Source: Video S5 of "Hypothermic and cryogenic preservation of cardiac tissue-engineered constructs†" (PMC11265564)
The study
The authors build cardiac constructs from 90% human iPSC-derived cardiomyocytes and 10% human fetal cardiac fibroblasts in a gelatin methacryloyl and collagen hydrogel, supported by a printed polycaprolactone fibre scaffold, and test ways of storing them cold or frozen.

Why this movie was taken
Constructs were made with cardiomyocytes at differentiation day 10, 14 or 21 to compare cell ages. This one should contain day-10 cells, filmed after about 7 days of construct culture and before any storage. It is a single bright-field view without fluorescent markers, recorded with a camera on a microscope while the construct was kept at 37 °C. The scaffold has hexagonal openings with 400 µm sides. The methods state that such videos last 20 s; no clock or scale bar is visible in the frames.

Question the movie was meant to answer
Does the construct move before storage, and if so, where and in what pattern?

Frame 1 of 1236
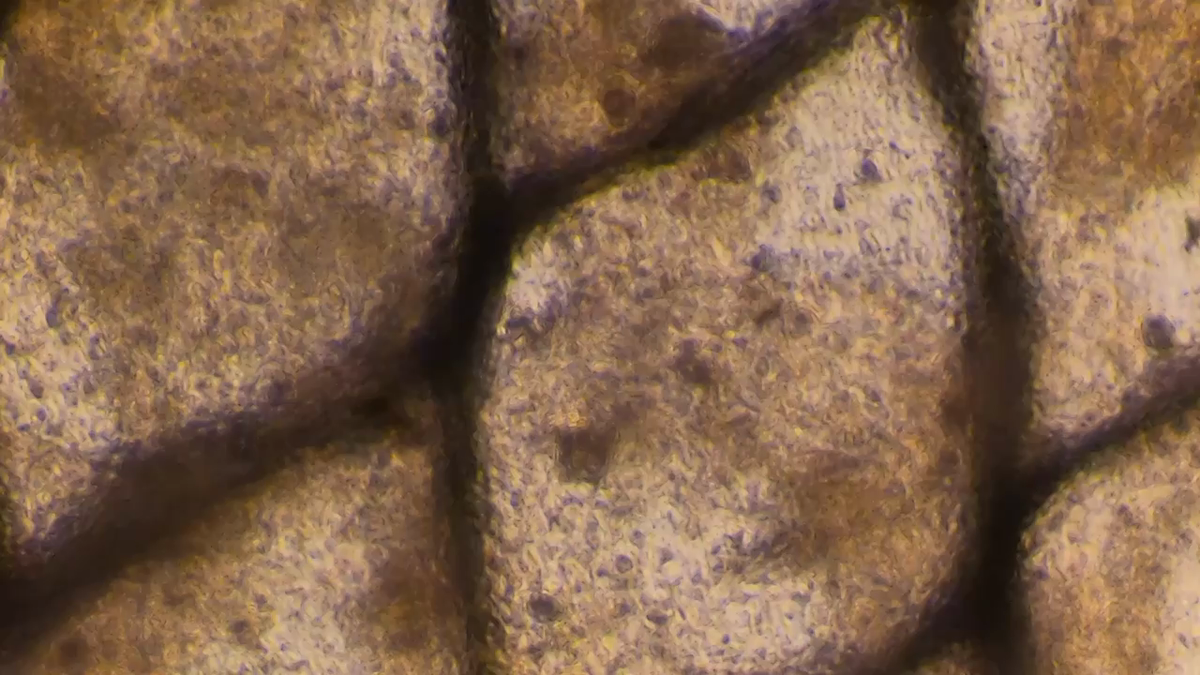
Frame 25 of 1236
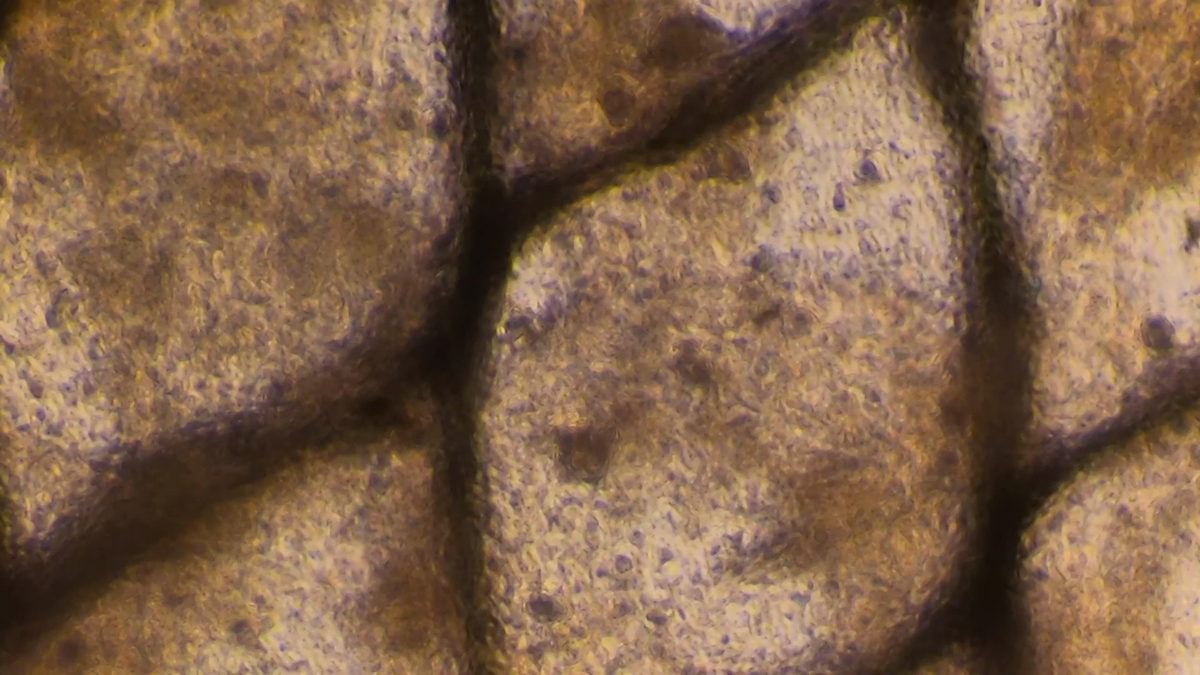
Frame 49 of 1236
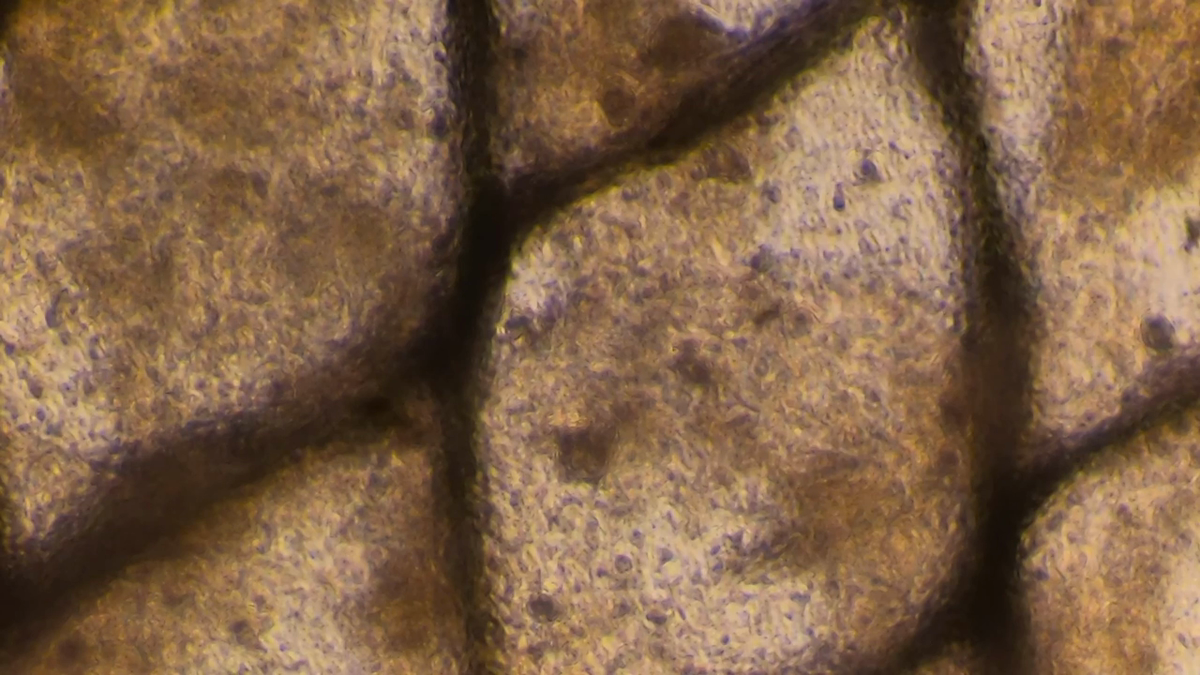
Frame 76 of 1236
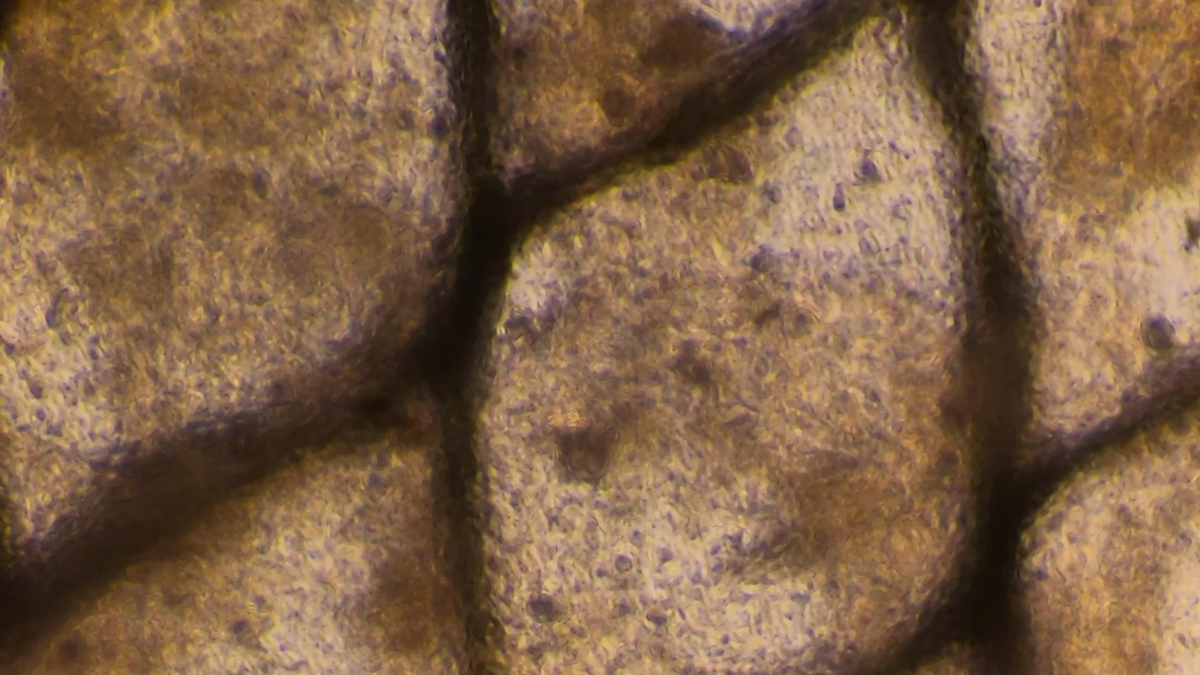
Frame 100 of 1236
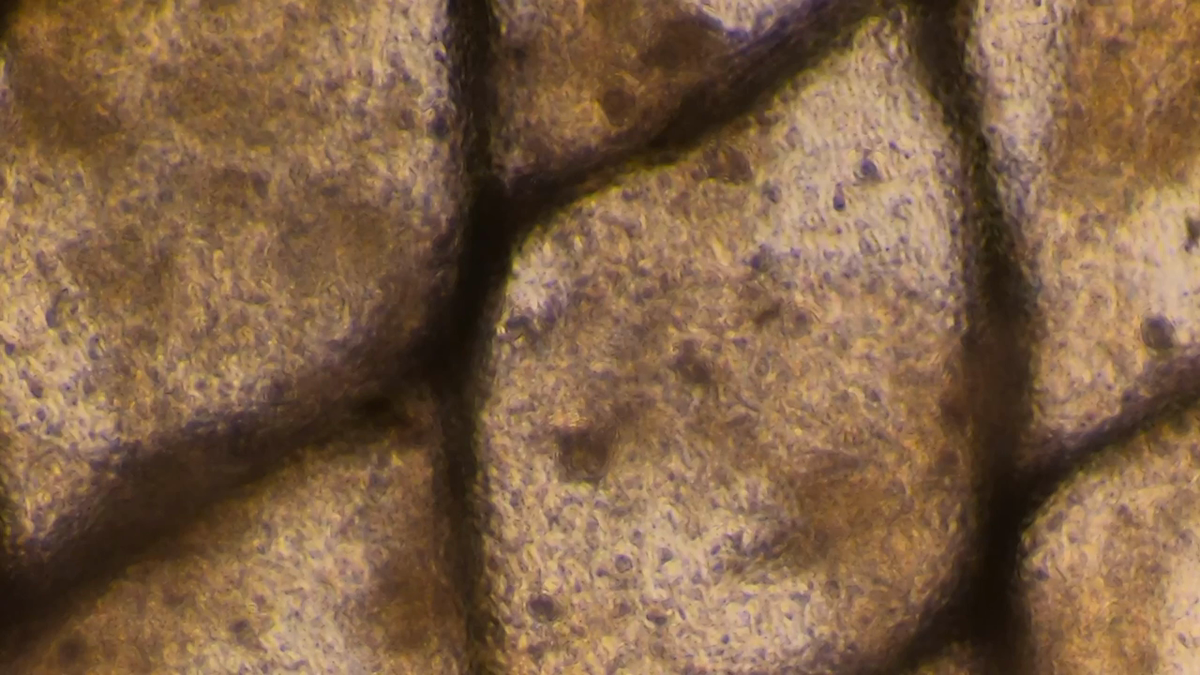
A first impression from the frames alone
Several rhythms coexist in a field only a few openings wide. The left opening beats about every 1.1-2.2 s and the central clump four times in all. Earlier measurements also gave weak recurrent movements about every 2.1 s in the lower-left opening, about every 1.3 s beside the right upright fibre, and twice, about 11 s apart, in the lower-right opening. After a week in a shared gel, cells separated by tens to hundreds of micrometres have therefore not all joined one excitable network. Failed electrical coupling across fibres or gaps between clumps is the likely cause. Rate alone would make storage results hard to compare, because it depends on which region is sampled.

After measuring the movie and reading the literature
Heart-cell patches beat at different rates
In one view of lab-grown heart tissue, a large patch spanning two scaffold openings beat 12 times while four clearly measured small groups moved 3, 4, 8 and 9 times, and four fainter groups also had their own counts.

No electrical recording exists for this movie, so the proposed cause, failed coupling, is untested. What can be tested is whether one rhythm explains the movement, and it does not.

After removing shared wobble and codec pulses, one large domain and eight small sites remain. The large domain beats 12 times, at intervals of 1.05 to 1.95 s. None of the eight small sites follows it beat for beat (8 of 8). Four are strong, with 3, 4, 8 and 9 onsets and mode ratios of 7.0 to 13.7, above all four controls (1.1 to 2.4) and a rejected edge artefact (6.2). Four are faint (3.7 to 5.3), above the controls but below that artefact, so I hold them less firmly. Of the first reader's five regions, three are strong and two, by the right fibre and at lower right, are faint. The reported timings were reproduced.

Fibres do not explain the map. The large rhythm occupies two openings either side of an upright fibre (r 0.98), falling at the fibre and rising beyond it. This is one crossing, drag is disfavoured rather than excluded, and the link may lie outside the focal plane. Three sites with different timing share the central opening.

Some results count against full independence. Six of 45 site pairs reached p of about 0 in a circular-shift test, including the large domain with two faint right-hand sites. Where three strong sites showed no phase relation, only 4 to 9 events were available.

Other movies: several rhythms in 2 of 4. In s002, by order the unpreserved control S1, clusters of 194, 47 and 13 tiles repeat every 32, 36 and 23 frames, before the movie turns almost static at about frame 345-380. In s008, patches of 10 and 3 tiles repeat about every 98 and 69 frames. In s007, 760 of 760 analysable tiles share one rhythm, but the whole field moves by 0.5 to 1.3 pixels and was not stabilised, so local rhythms could be masked. s005 shows mainly shake. By file order s007 is d14 and s008 is d21, opposite to the paper's text, so labels or order need checking before any claim about cell age.

The source already says that d10 constructs show no or cluster-like contractions, citing this video, and that rate alone misleads. A later study found isolated clusters in GelMA on a similar scaffold. The timings and the rhythm shared across a fibre are the only additions.

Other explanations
1) Wobble or codec artefact: under 5% for the 4 strong sites; about 20% for any one faint site, since a rejected artefact had a higher mode ratio than all four. 2) Passive drag by the left opening: cannot give different counts. For the upper-middle opening, beat-locked signal falls to about 0.2-0.3 at the fibre and rises to 1.3 beyond, which disfavours drag, but a dark fibre lowers contrast and displacement fits failed (R2 at most 0.23); about 15%. 3) The two openings join in tissue above, below or outside the view rather than across the fibre itself: not excluded, untested. 4) Fibres isolate openings: the one crossing speaks against it as a rule; about 10% as a contributor. 5) Intermittent conduction from one shared driver to some small sites: about 20%. 6) Fewer myocytes or slower local pacemakers with normal coupling absent only because of gaps in tissue: cannot be separated from failed coupling with these data.

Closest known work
Nearest opened: the source, PMC11265564, which already states cluster-like contraction for this video. Next: PMC13577836 (passages read; dated after the source): hiPSC-cardiomyocytes and cardiac fibroblasts, about 9:1, on melt-electrowritten hexagonal scaffolds; 'in GelMA only isolated beating clusters were observed', fibrin gave coordinated beating; tissue thickness is said to rule out electrical isolation between pores. Same: scaffold, GelMA, clusters. Differs: no cluster timing in the passages read. PMC3197640 (passages read): fibrin engineered heart tissue beats coherently 5-10 days after casting. PMC3123623 and PMC5583397: abstracts only. Left as new: cluster timings in this one movie and one rhythm shared by two openings.

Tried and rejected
Tile modes without stabilisation: dominated by field-wide wobble. Phase correlation failed on a library argument, replaced by gradient regression. (665,530), ratio 1.5, and edge (1192,530) rejected as artefact. Full-size scan of four movies returned nothing, rerun smaller. Displacement fits, R2 at most 0.23, not used. Phase p-values for the clump and (1150,630) are invalid, with three and two onsets. In s008, a cluster at 59.7 frames (the codec repeats every 60 in the main movie) and a scattered one of 13 tiles were not counted. Conduction speed was not estimated: no delay was resolved at 50 ms.

